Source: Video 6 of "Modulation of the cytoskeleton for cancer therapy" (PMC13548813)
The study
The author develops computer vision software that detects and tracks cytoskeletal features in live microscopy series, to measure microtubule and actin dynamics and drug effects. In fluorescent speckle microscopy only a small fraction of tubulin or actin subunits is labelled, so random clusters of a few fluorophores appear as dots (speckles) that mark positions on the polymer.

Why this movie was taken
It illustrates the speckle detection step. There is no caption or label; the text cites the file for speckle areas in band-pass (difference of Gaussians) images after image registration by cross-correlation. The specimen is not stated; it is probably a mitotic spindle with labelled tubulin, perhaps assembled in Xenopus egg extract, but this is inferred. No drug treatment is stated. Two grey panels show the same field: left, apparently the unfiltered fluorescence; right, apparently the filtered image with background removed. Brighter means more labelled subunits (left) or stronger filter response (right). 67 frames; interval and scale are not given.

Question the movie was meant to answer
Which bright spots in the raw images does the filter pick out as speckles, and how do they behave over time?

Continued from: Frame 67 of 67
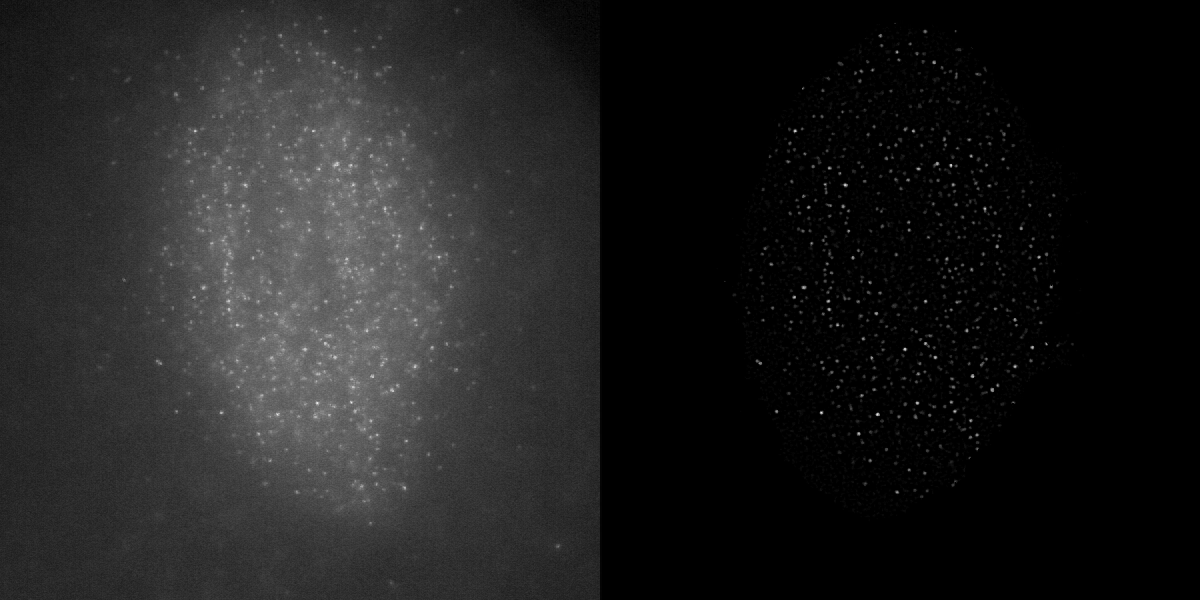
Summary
This is probably a metaphase-like spindle whose polymer streams continuously toward both poles while the array lasts. Times are frame numbers, because the interval is unknown.

From frame 1 to 67 speckles in the upper half move toward the upper pole and those in the lower half toward the lower pole, each at about 0.7% of spindle length per frame. At that rate a mark would need roughly 70 frames from the equator to a pole. Near the middle both directions are interleaved, sometimes on one bundle, as antiparallel microtubules sliding apart would show. Length and width stay within about a tenth. Bundles outlast their marks because flux and new labelled polymer refill them: the row left of the central darker space (frames 13–29) is emptied by flux by frame 34.

The axis also turns by about 14 degrees, mostly after frame 19, the lower pole toward the right flank. The glow declines, fitting bleaching; its frame-to-frame flicker is shared by the surroundings and is not polymer change.

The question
The filter picks out compact local peaks, in register with the raw image, and removes diffuse glow. It works inside a fixed outline that does not follow the turning spindle, so many outlying speckles (frames 36 and 53) have no filtered counterpart. It cannot tell polymer marks from aggregates or noise.

The speckles move poleward in both halves throughout. The match between successive patterns, followed along the flux, falls by about 40% per frame, so most speckles are recognizable for only a few frames; over a hundred can be followed for nine or more, the longest for about thirty. Turnover, focus, compression and unequal speeds all shorten these times. In Xenopus extract spindles tubulin stays in a microtubule for about 16–20 seconds [PMC5814149]. Neither micrometres per minute nor seconds can be given here. Between frames 63 and 64 an oversized step in both halves suggests a gap in the recording.

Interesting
First, flux is shown, its motor is not. Blocking kinesin-5 stops microtubule transport in Xenopus extract [PMC5814149], so it is the leading candidate; speckle tracking with and without an inhibitor would test it. Tilt cannot be the cause, because in the later frames upper-half speckles on both flanks move toward the upper pole, and lower-half groups on both flanks can be seen moving toward the lower pole.

Second, a few marks just below the central darker space lag behind their neighbours around frames 34–42. Kinetochore microtubules flux more slowly than their neighbours in Xenopus extracts [PMC9364240], so these may be kinetochore fibres. My confidence is low; labelled kinetochores would decide.

Third, the outline, the mid-spindle lanes and the direction of flux all turn together, so the tilt is a real turning of the microtubule array rather than a focus effect. Flow, attached microtubules or reshaping at the poles could cause it; inert beads to report flow and tracking of both poles would separate these.

